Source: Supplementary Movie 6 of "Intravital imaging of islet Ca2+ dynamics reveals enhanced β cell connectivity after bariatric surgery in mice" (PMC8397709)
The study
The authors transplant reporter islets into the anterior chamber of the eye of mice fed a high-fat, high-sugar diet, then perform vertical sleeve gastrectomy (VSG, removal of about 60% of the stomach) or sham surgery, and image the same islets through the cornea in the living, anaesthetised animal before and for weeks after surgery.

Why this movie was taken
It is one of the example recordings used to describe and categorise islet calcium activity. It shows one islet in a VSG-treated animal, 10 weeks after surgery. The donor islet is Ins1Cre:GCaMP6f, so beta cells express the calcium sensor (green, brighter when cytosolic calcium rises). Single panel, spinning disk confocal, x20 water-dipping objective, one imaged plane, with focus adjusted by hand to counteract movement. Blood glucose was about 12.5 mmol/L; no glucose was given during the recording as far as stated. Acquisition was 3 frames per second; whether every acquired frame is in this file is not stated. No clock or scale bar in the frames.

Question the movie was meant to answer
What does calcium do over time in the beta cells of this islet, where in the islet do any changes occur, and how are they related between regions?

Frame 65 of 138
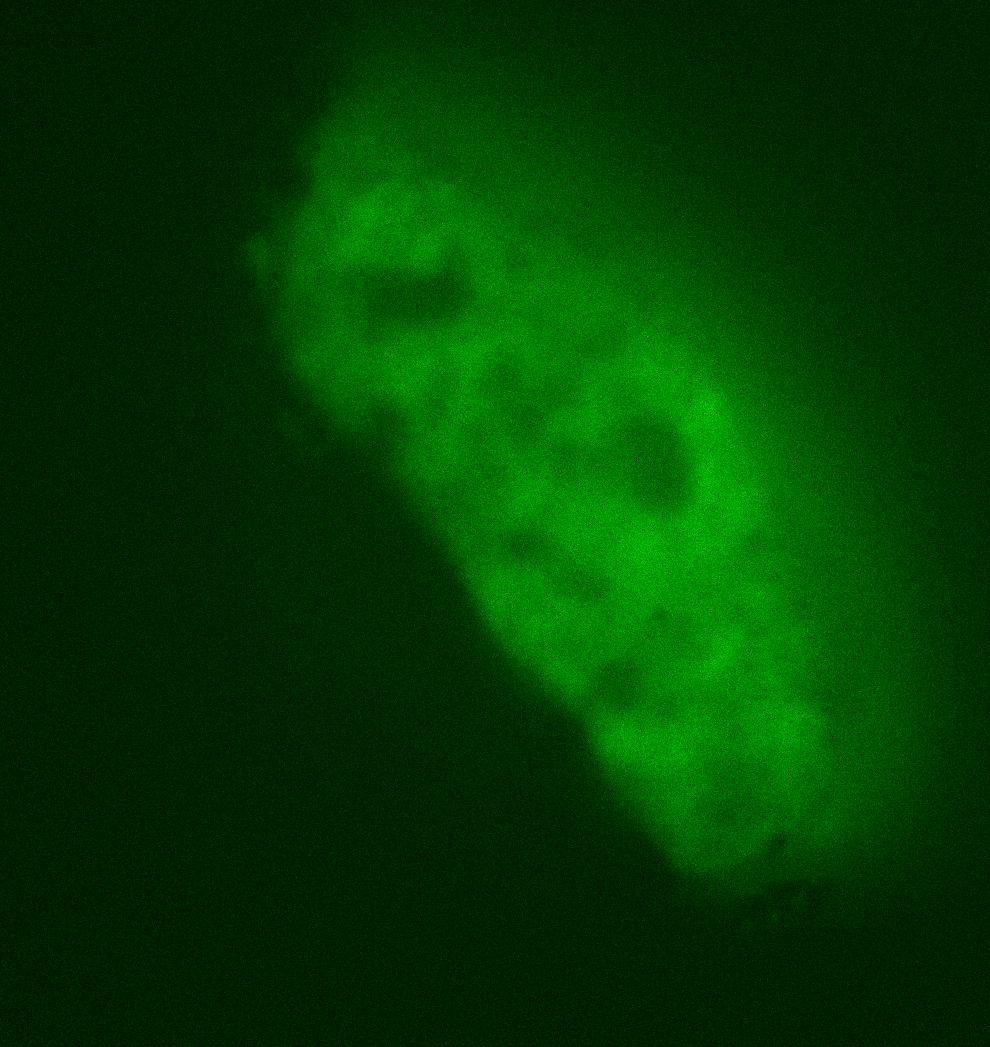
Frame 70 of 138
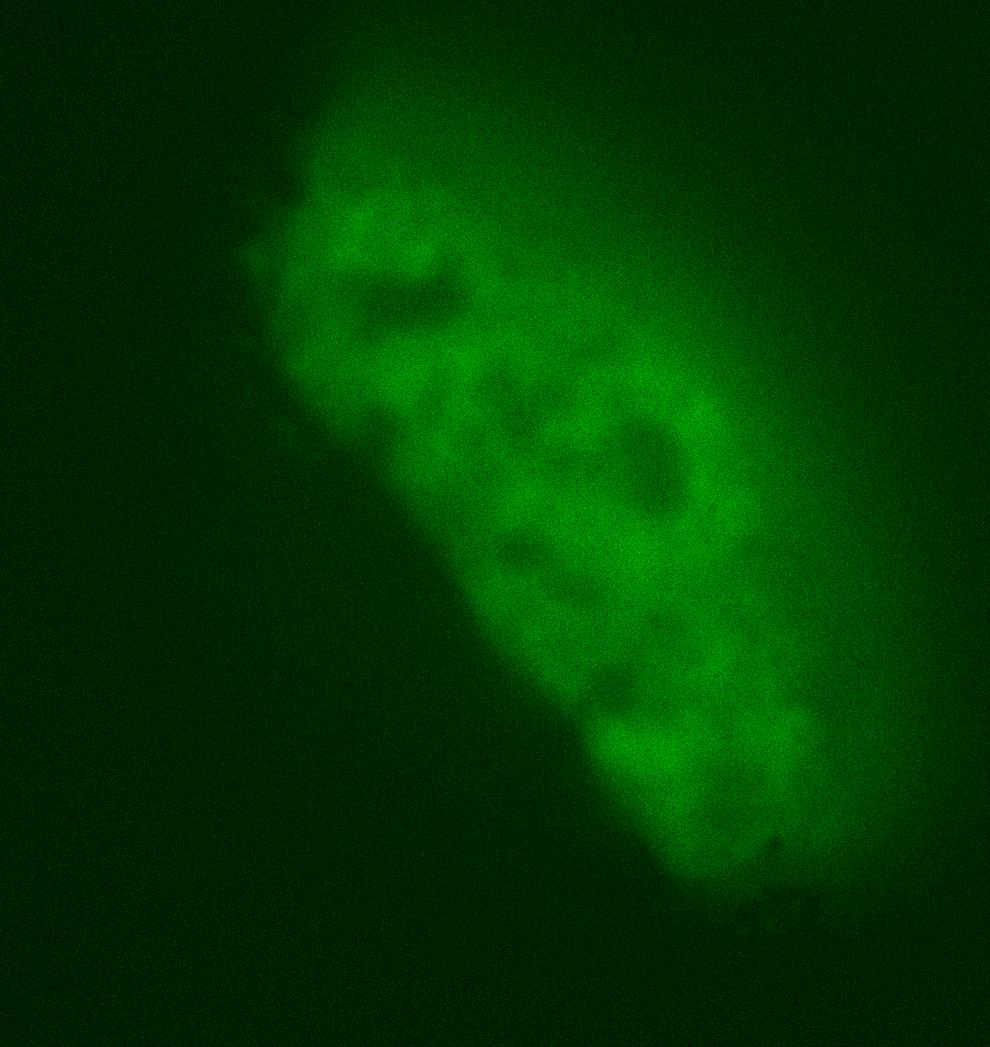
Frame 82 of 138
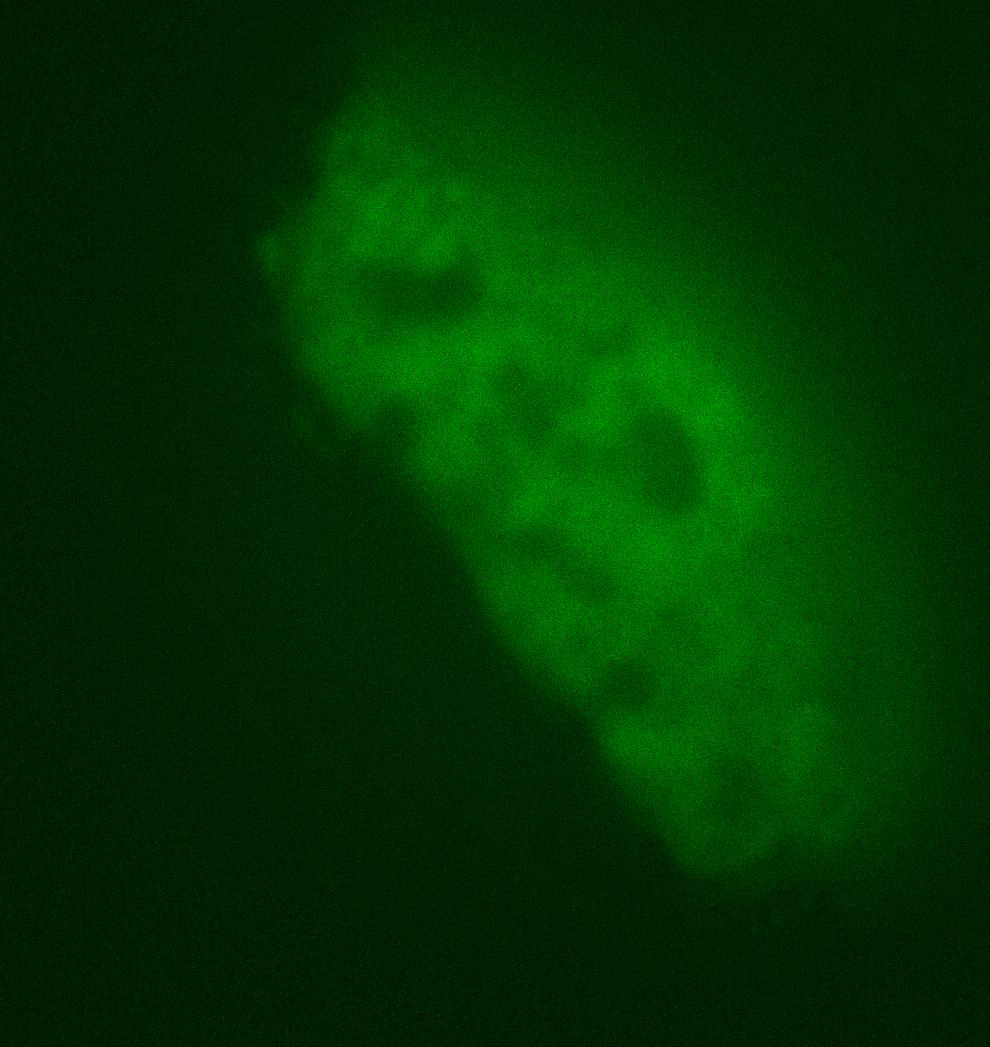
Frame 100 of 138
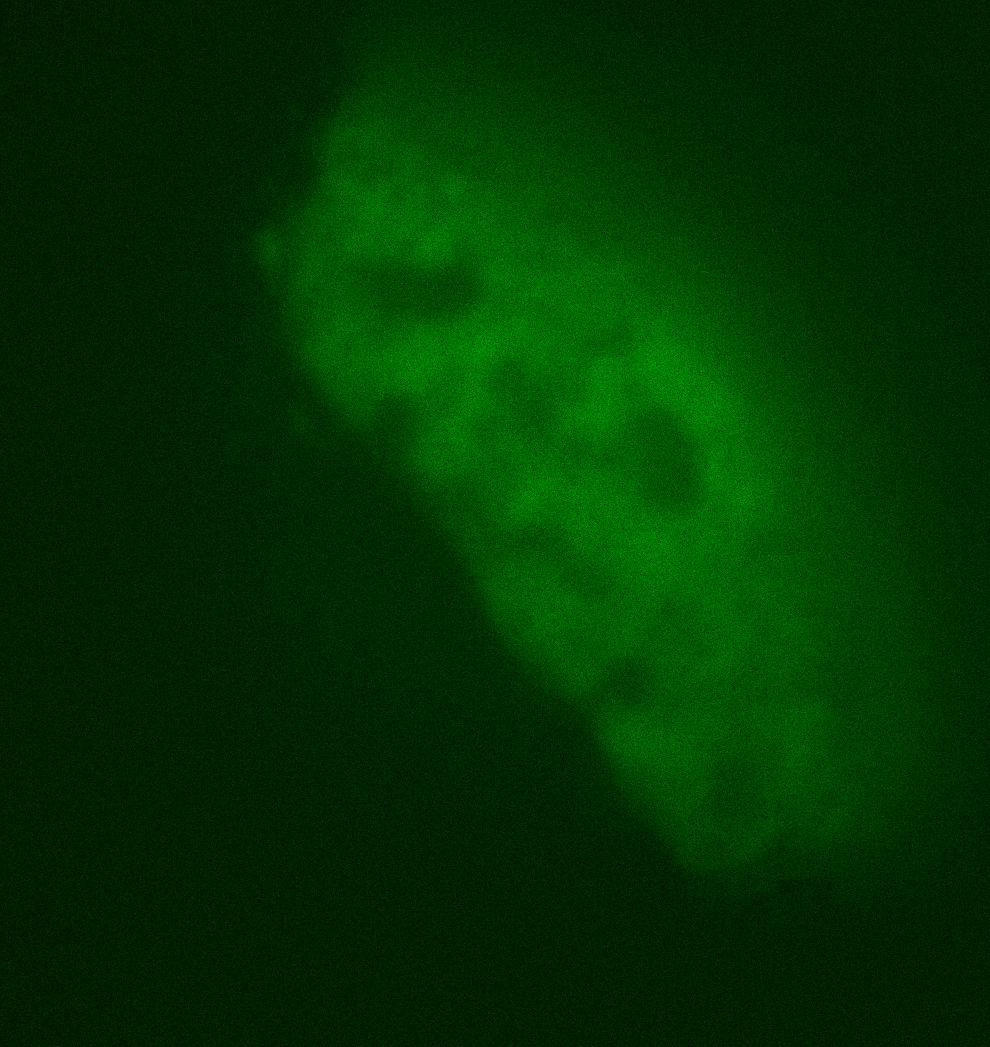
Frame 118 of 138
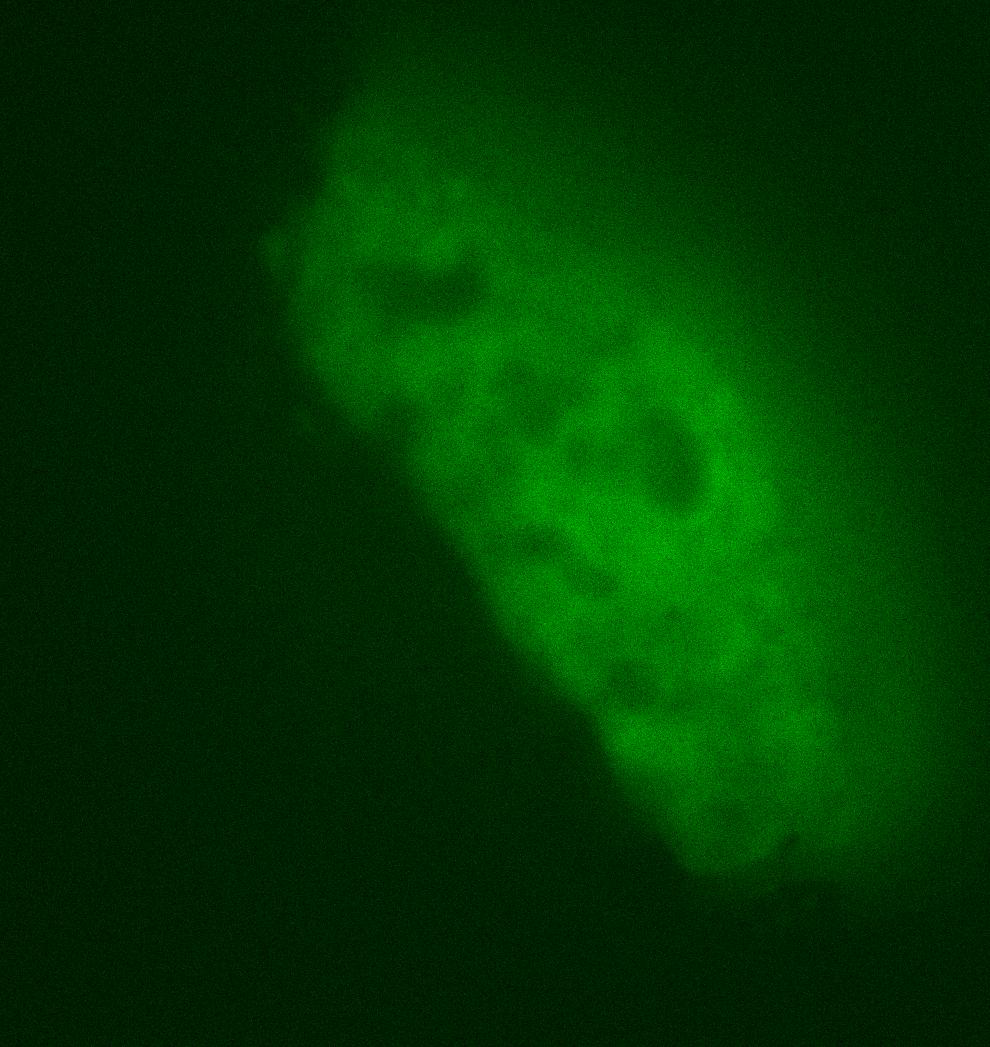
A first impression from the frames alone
The beta cells that recover last are the first to fire again, from a new initiation site. The first rise begins at the lower middle inner margin at frame 11. The lower end then keeps calcium high longest, falling at frames 70 to 74, yet it starts the next rise at frames 113 to 115. Its rest is therefore the shortest in the islet. Simple refractoriness left by the last burst would predict the opposite: the region that recovered first should be ready first. A locally stronger drive (metabolism, less potassium current, or a change in local perfusion in the eye) could explain both the longer response and the earlier restart. This is inference from one pair of events in one plane.

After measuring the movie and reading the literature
Slowest end of islet restarts the next wave
In one transplanted mouse islet filmed over one pair of calcium waves, the end that stayed active longest was also the end where the next wave came in, but the spots that recovered last were not the spots that fired first.

Beta cells in an islet fire together because they are electrically coupled, and each calcium wave must start somewhere. This movie catches two successive waves in one islet in the eye of a mouse ten weeks after sleeve gastrectomy. The first reader saw that the lower end stays high longest yet starts the next wave.

The tests that would establish a rule are missing or unfavourable. There is one pair of waves, so repetition cannot be tested. None of the five other movies has two clean whole-islet waves, and movie 4 is a weak counterexample. The same spots are not involved: none of the eight last-falling blocks is among the eight first-firing ones. The strong correlation between late recovery and early restart (rho -0.84) falls to between -0.14 and -0.36 once position along the islet is removed.

What is seen is regional. The first wave appears in this plane at the lower-middle inner margin at about frame 11 and reaches the bottom at about 12.3. Calcium falls first in the upper-middle (half fall at frame 55) and last at the bottom inner side (frame 72). The second wave enters at the outer lower edge at frame 112 and reaches the top by about 120. Rest was 42-45 frames at the bottom and 55-64 in the upper half. Difference images show both entries, and the order holds at three thresholds. Drift, saturation and bleaching do not explain it.

The last cells to recover lie at the inner tip; the outer edge that lights up first is about 260 pixels away, and the tip follows two to three frames later. The edge is out-of-focus glow, so the true origin may lie outside the plane. A single fixed site there would not reverse the in-plane order unless conduction changed.

A shift of wave axis is the simplest account and is known: light-sheet imaging of isolated islets found substantial axis changes in 57% of 25 islets, with glucokinase activation stabilising the axis. Whether a stronger local drive joins the longer response to the earlier restart is untested; the lower end did not lead the first wave, and no drive, voltage or perfusion was measured. Residual calcium and chance remain open. Simple refractoriness is only weakly tested, since every region had rested about 14 s or more if the file runs at 3 frames per second.

The paper plots the first wave by region, with the lower area falling late, but does not discuss it or plot the second by region. What is left is one in vivo example of a known shift of origin, and a hypothesis that needs many cycles in three dimensions.

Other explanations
1. Fixed pacemaker above or below the plane, about 10%: both waves start as out-of-focus glow, so true origins may be off-plane, but one fixed site with fixed conduction cannot reverse the in-plane order (+1.2 to -3.2 frames). It would need changed conduction. 
2. Coincidence: included above (45%). One pair of waves in an elongated islet with two ends. 
3. Artefact of drift, focus or normalisation, about 3%: order survives registration and three thresholds and is plain in difference images. Out-of-focus mixing does make the exact origin uncertain. 
4. Residual calcium priming the lower end, about 7%: a slow tail persists there up to the next rise, and resting level before wave 2 is about 4-9% above that before wave 1 in seven regions. Cannot be separated from drive. 
5. Local perfusion in the eye: no vessel label; cannot tell. 
6. 'First to recover leads' (simple refractoriness): not seen in this 1 cycle, as upper-middle cells rested about 20 frames longer and fired later. But all regions had rested at least about 42 frames, which may exceed any refractory period, so this is a weak test.

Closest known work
Nearest, opened: PMC11820133 (Jin et al., eLife 2025). 3D light-sheet imaging of isolated islets: leader cells change identity between oscillations, 57% of 25 islets show substantial wave-axis change, glucokinase activation stabilises the axis, and cells that depolarise first are an unstable population. Same: the origin moves between consecutive waves. Differs: ex vivo, 3-5 min oscillations, leaders defined as first to rise and first to fall. Left as new: only one in vivo example in which the end last to recover is entered first next; in the passages read, Jin et al. do not report this order. 
PMC11996457 (abstract only): leaders in eye-engrafted islets stable for at least 7 days in normoglycaemia; a contrast with the shift here. 
PMC8988149 (opened): delays to glucose steps, not wave order. 
PMC13124488 (opened by search terms): review, no relevant match. 
PMC13456486 (opened by search terms): ER calcium and waves, no relevant match.

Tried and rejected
Drift, saturation, bleaching, repeated frames as causes. Block-level link between late recovery and early restart: 0 of 8 blocks shared, weak after removing position, 3 for, 2 against, 1 tie across the six sixths. Movie 4: a local burst (spot, frames about 22-35) is followed by a larger wave that begins in the lower inner area at frames 53-55, while the spot joins after about 57; the last active place did not lead, though the first event was only local. Movie 5: half fall at 63 at the bottom and 77 at the top, no second rise. Movie 3: slight rise from about frame 45-50, not clean of focus change. Movie 2: second rise diffuse at the last frames. Eight literature searches found no direct report of 'last to recover leads next'.

